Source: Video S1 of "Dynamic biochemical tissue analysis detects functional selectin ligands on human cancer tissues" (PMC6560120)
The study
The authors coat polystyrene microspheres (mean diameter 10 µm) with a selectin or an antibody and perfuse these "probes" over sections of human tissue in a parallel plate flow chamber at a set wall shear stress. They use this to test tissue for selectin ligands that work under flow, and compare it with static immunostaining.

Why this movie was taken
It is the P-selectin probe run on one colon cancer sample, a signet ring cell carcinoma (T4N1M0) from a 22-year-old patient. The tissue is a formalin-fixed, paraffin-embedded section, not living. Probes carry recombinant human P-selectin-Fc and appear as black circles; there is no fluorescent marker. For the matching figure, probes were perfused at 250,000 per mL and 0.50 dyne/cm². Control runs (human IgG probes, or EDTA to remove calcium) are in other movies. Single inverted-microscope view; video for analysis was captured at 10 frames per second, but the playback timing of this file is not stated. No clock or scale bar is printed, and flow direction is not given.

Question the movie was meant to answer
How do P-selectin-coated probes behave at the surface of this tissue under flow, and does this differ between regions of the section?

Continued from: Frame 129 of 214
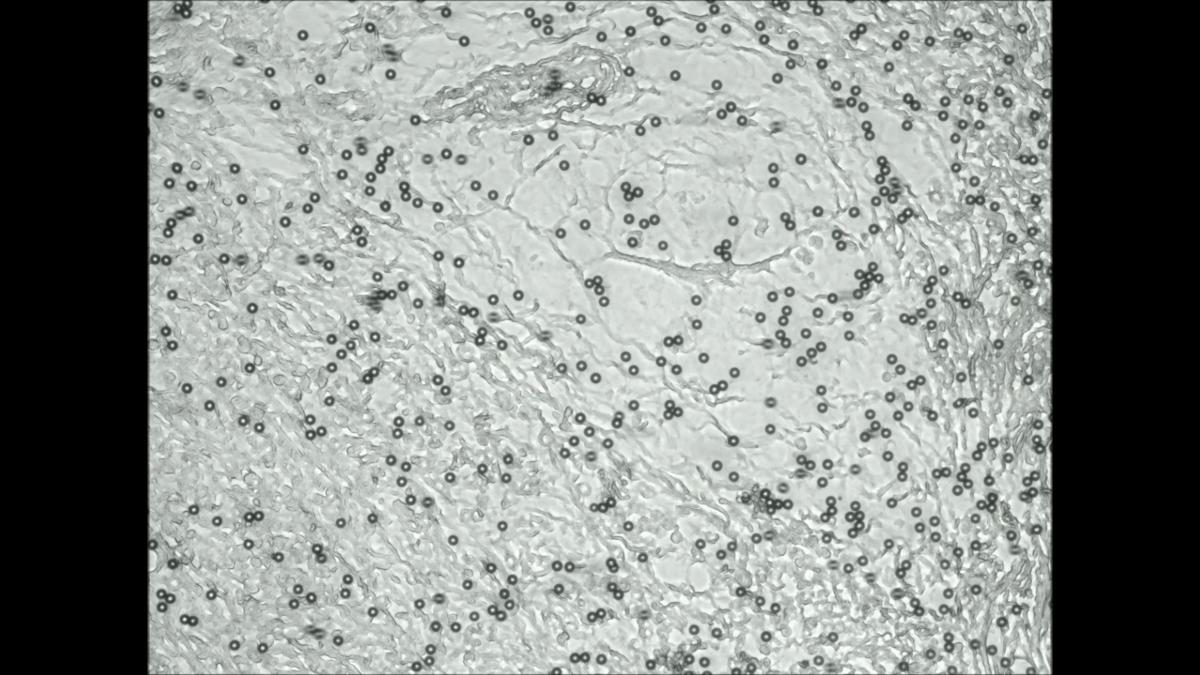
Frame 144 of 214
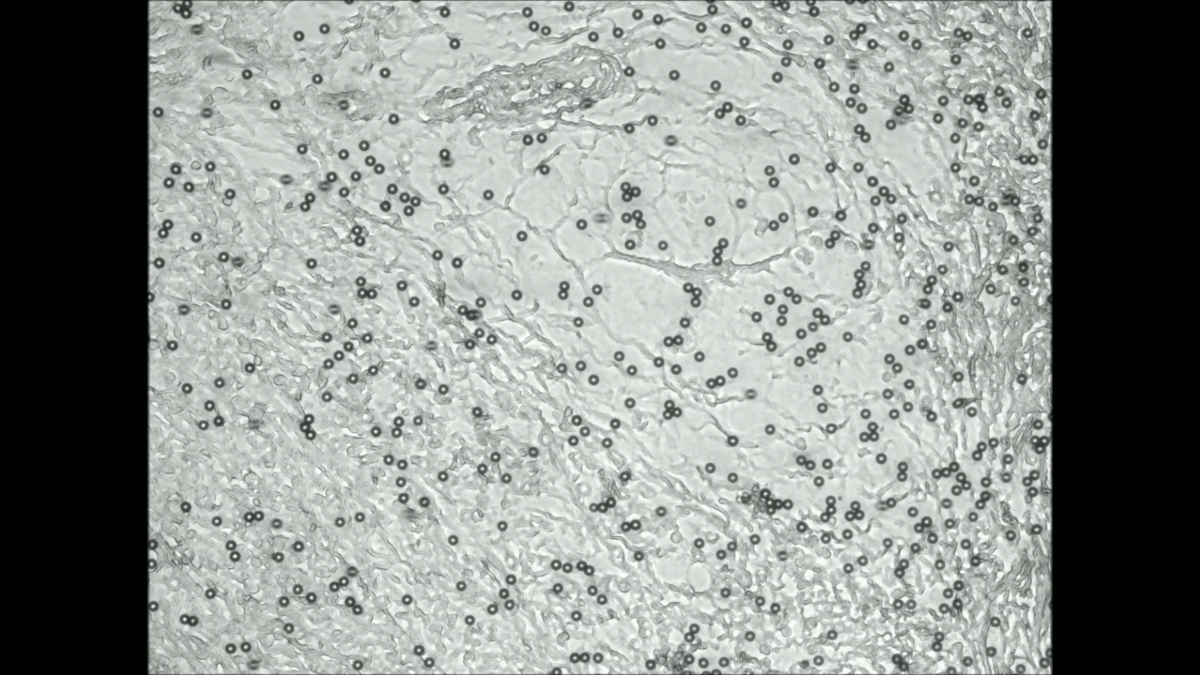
P-selectin adhesion is turning over within groups: bonds that held a cluster give way, while a held single probe elsewhere gains partners. The cluster below the left end of the curved septum, which survived traffic earlier, splits as two probes leave together. One of the remaining two stays nearly fixed, while the other creeps about one and a half diameters. The departing pair advances about three diameters, two of them in a burst of about two frames, then creeps, repeatedly changing its orientation. Uneven bond failure at each probe probably lets one outpace the other, although nearby flow disturbance could have started the release.

Farther into the same pool, a lone held probe becomes a compact trio when a travelling doublet stops beside it within about a frame, probably because contact or slowed flow gave bonds time to form. The recently packed cluster at the pool's right edge meanwhile thins, so its crowding was not stable capture.

In the septum-bounded compartment, one probe rolls about two and a half diameters while the trio still holds. This persistence favours lasting differences in ligand or probe coating, without establishing a regional difference.

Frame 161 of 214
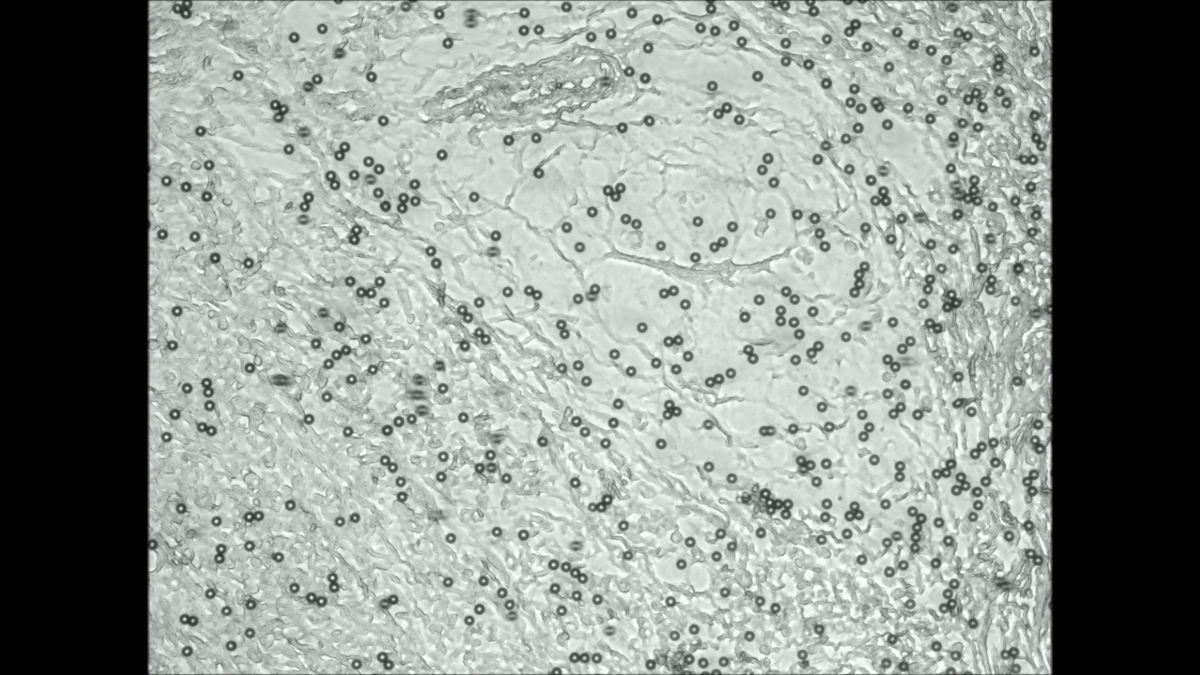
P-selectin contacts that looked durable now fail, though usually into a short roll followed by renewed holding. Inside the septum-bounded compartment, the trio stays put for most of the interval, then shifts about one and a half diameters together within the last three frames. Its earlier persistence therefore reflected long-lived adhesion, not permanent arrest.

Below the curved septum, another trio opens within about three frames: two probes step roughly two diameters downstream, then creep, while the third lags. A nearby single probe rolls over three diameters in the same burst before almost stopping. Smeared probes lie beside them just beforehand, so a collision or local flow disturbance probably overloaded several bonds, and new ones formed on adjacent pool surface.

A neighbouring pair, the compact trio deeper in the pool and a column of four at its right edge scarcely move. This argues against a general flow surge and favours local disturbance or differences in bond number.

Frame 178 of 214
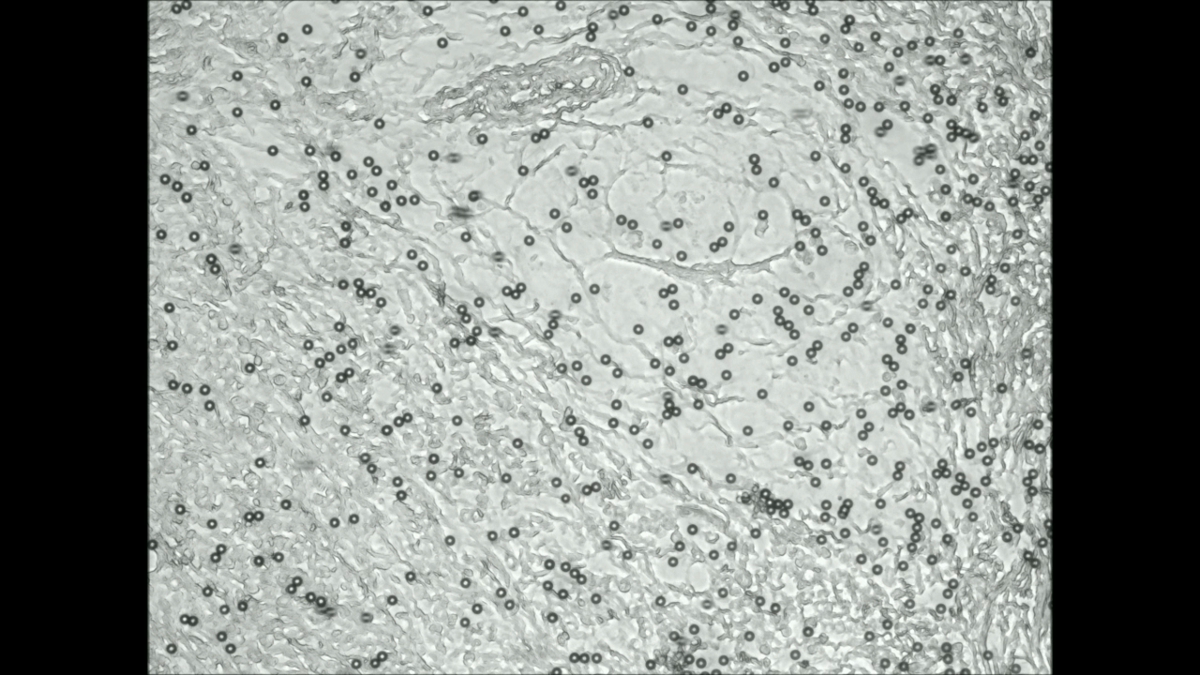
P-selectin probes that had been stationary now roll in brief steps, each ending in renewed holding. Inside the septum-bounded compartment, the trio that began to shift last time advances about a diameter at once, then almost holds for around eight frames. It steps another diameter within three frames and holds again, with its members rearranged but together. A blurred clump passes close by during the hold without dislodging them, whereas a smeared doublet lies just upstream before the second step, so traffic may help release but does not suffice. Two nearby probes barely move throughout.

Below the curved septum, two neighbouring groups release within the same three frames. Two members of a row of three move about one and a half diameters and then creep, leaving the third behind, while a pair rotates and rolls nearly three. Another pair close by stays fixed. Shared timing suggests a local flow disturbance; the unequal outcomes probably reflect differing bond numbers, through patchy ligand or unequal coating.

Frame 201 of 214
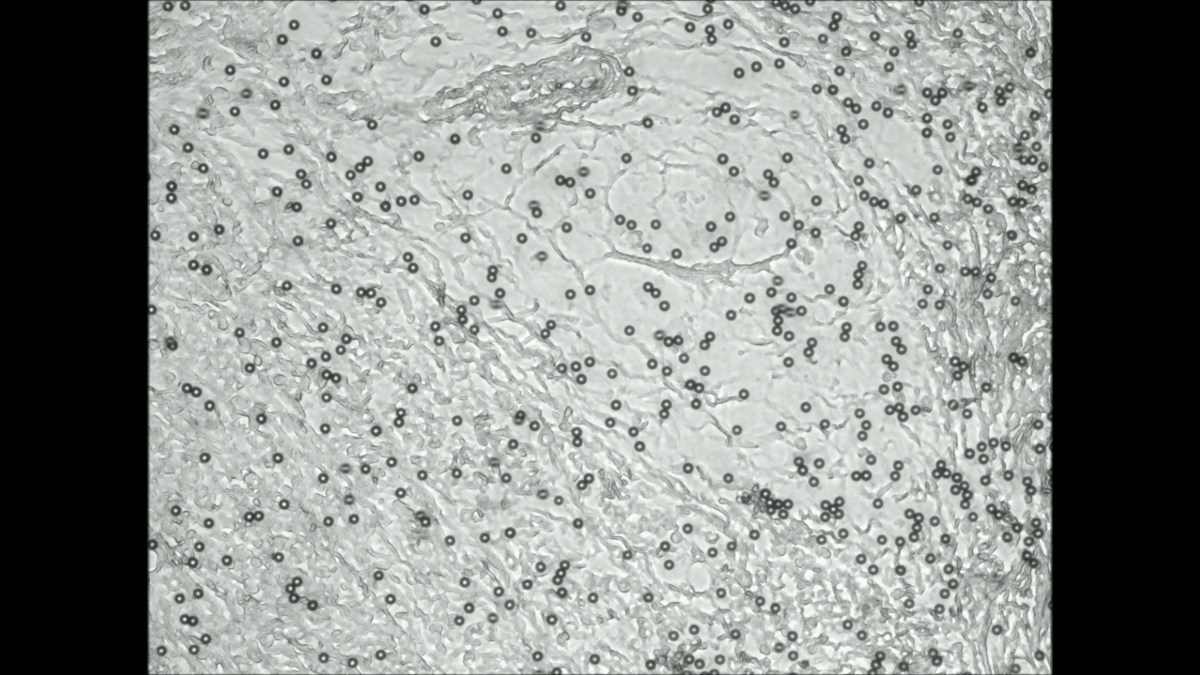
P-selectin contacts continue to cycle between holding and rolling, and one release now begins without visible contact. At the left edge of the pale pool, beside the fibrous tissue, a trio holds for about 11 frames, then swings toward a column within one frame. A free probe passes about three diameters to the side in that same frame, so a brief flow disturbance may have helped, although spontaneous bond failure is equally possible. At least two members then advance roughly two diameters while still close together. Rear bonds probably failed at unequal rates, turning the group.

Farther left, a row of three stays fixed while blurred clumps cross nearby tissue. A neighbouring cluster loses one upper member between holds, but its other three scarcely move, again suggesting different bond numbers within one group.

Inside the septum-bounded compartment, probes along its upper part roll about two to five diameters, while two pairs lower down barely shift. Capture strength therefore varies widely within one smooth area. Patchy ligand or unequal coating remains plausible, and these tracks do not show a regional difference.

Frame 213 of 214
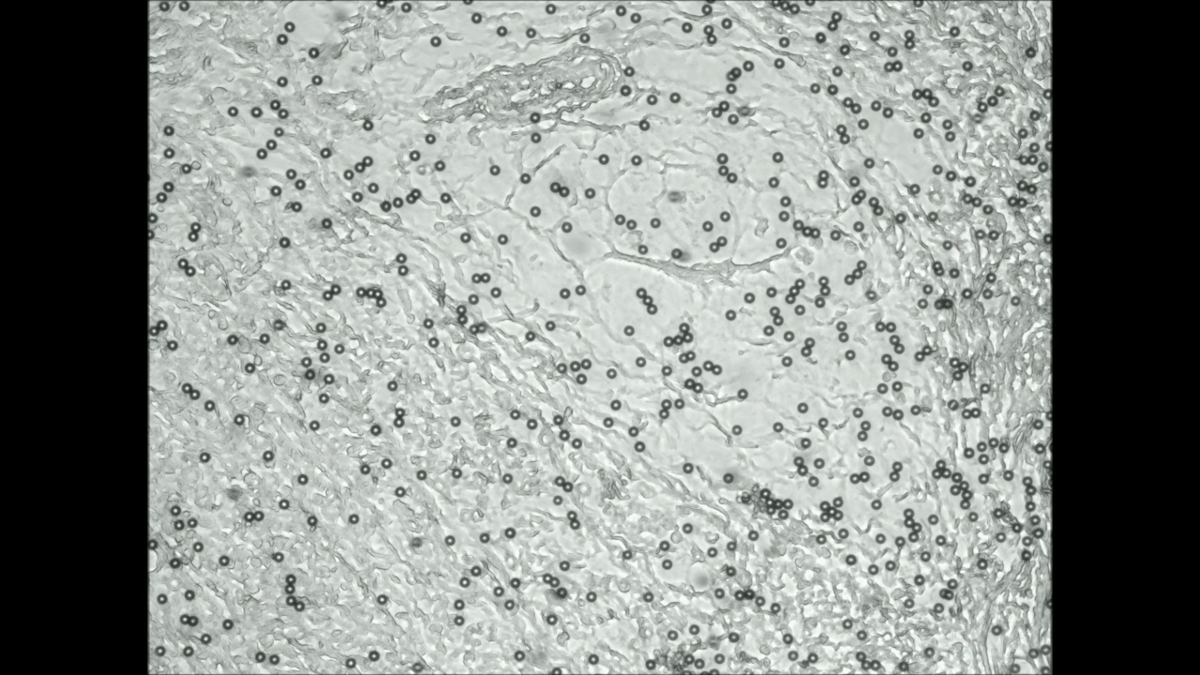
The force driving the P-selectin contacts appears to fall as the movie ends. Until about frame 208 free probes travel six to seven diameters per frame. Over the last four or five frames this drops stepwise to about two, more moving probes appear as sharp rings, and the mean speed of creeping probes roughly halves. Because both populations slow together and smearing shrinks, flow is probably being reduced, rather than adhesion suddenly strengthening; closer frame spacing could explain only the shorter steps.

Before that, turnover continues. Over the pool below the curved septum, a pair creeps about two diameters at a fairly even pace and packs beside a pair that never moves. At the top of the septum-bounded compartment, another probe rolls about three diameters to join others, and a fast, smeared probe passes close by without sweeping them away. Near the septum's right end, two held probes gain a third between them only in the last two frames, under the weakened flow, so that one need not be capture by bonds.

Holding still varies locally: a pair lower in the compartment stays nearly fixed, while a column at the pool's right edge tilts as its lower members creep around a fixed upper one. Across the field, median advance in this interval is near zero at the dense right-hand margin, about a tenth of a diameter in the pool and a quarter over the left tissue. This suggests a regional gradient, though its cause remains open.

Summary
P-selectin on the probes meets ligand-like sites preserved in the fixed section. Bonds that form and break quickly let flow push a probe along while the surface restrains it. From frame 1 many probes already lay close to the surface. By frame 16 some rolled leftward, others stayed fixed, and free probes streaked past along the same axis at about seven diameters per frame. Captures were seen at frames 8 and 42, release and cluster break-up at 48-62, and hold-and-step rolling most clearly at 78-90. From 105 to 161 clusters repeatedly split, moved a few diameters and held again, while fixed probes gathered newcomers. At 162-208 this turnover continued on both the pale pools and the cellular tissue. From about frame 209 free and creeping probes slowed together, probably because flow was falling. Local differences in bond number, through patchy ligand or unequal coating, probably explain why neighbours behave differently. The tissue cannot respond, so changes reflect bonds, flow and probe contacts. No clock is printed; at 10 frames per second the movie would last about 21 s, but free probes would then move about 0.7 mm/s, fast for 10 µm spheres near the wall at this shear, so frames may be farther apart or these probes may travel well above the surface.

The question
The movie answers largely. Under flow, probes are captured, roll in steps, hold and release (frames 8, 42, 62, 90, 105 and 178), as expected of selectin adhesion. All these behaviours occur over both pools and cellular tissue, and differences between neighbours are clear, as in the septum-bounded compartment at frames 47, 129 and 201. A regional gradient is also measurable: median advance per ten frames falls from about 0.28 diameter over the left tissue and 0.2 across the middle and pool to 0.08 at the dense right-hand edge, where held probes are also denser early on. Free probes are only about a tenth slower there, so shear alone probably does not explain it; ligand, surface relief or nonspecific sticking could. In the paper's IgG and EDTA movies of this tissue (S2 and S3, whose supplement labels conflict), probes are far fewer and either stay fixed or pass quickly: about 40 remain in place in one and almost none in the other. Neither shows the slow creep seen here, so rolling is the part best explained by P-selectin.

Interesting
1. A small subset never moves: at least 17 of about 257 well-resolved probes in frame 1 mark places occupied again at frames 31, 62, 105, 161, 188 and 213. A pair in the pool below the curved septum also stays. One control also has fixed, never-creeping probes, so some of these may be mechanically or nonspecifically stuck rather than on dense ligand. The positions are fairly certain, the cause is not. Add EDTA during flow, then stain those sites for sialyl Lewis x.

2. Held probes gain neighbours (frames 30, 47, 129 and 144), so clusters may reflect contact or sheltering rather than ligand-rich patches. Moderate confidence. Gains in the last five frames should be left out because flow was probably falling. Lower the probe density and test whether capture sites recur between runs.

3. The smooth pale pools support rolling. If they are extracellular mucin, secreted glycoproteins might carry P-selectin ligand outside cells and act as decoys or adhesive matrix. Low to moderate confidence, because the pools' identity is a guess. Stain the same section for mucin, then repeat after sialidase or mucin-specific protease, alongside IgG probes.

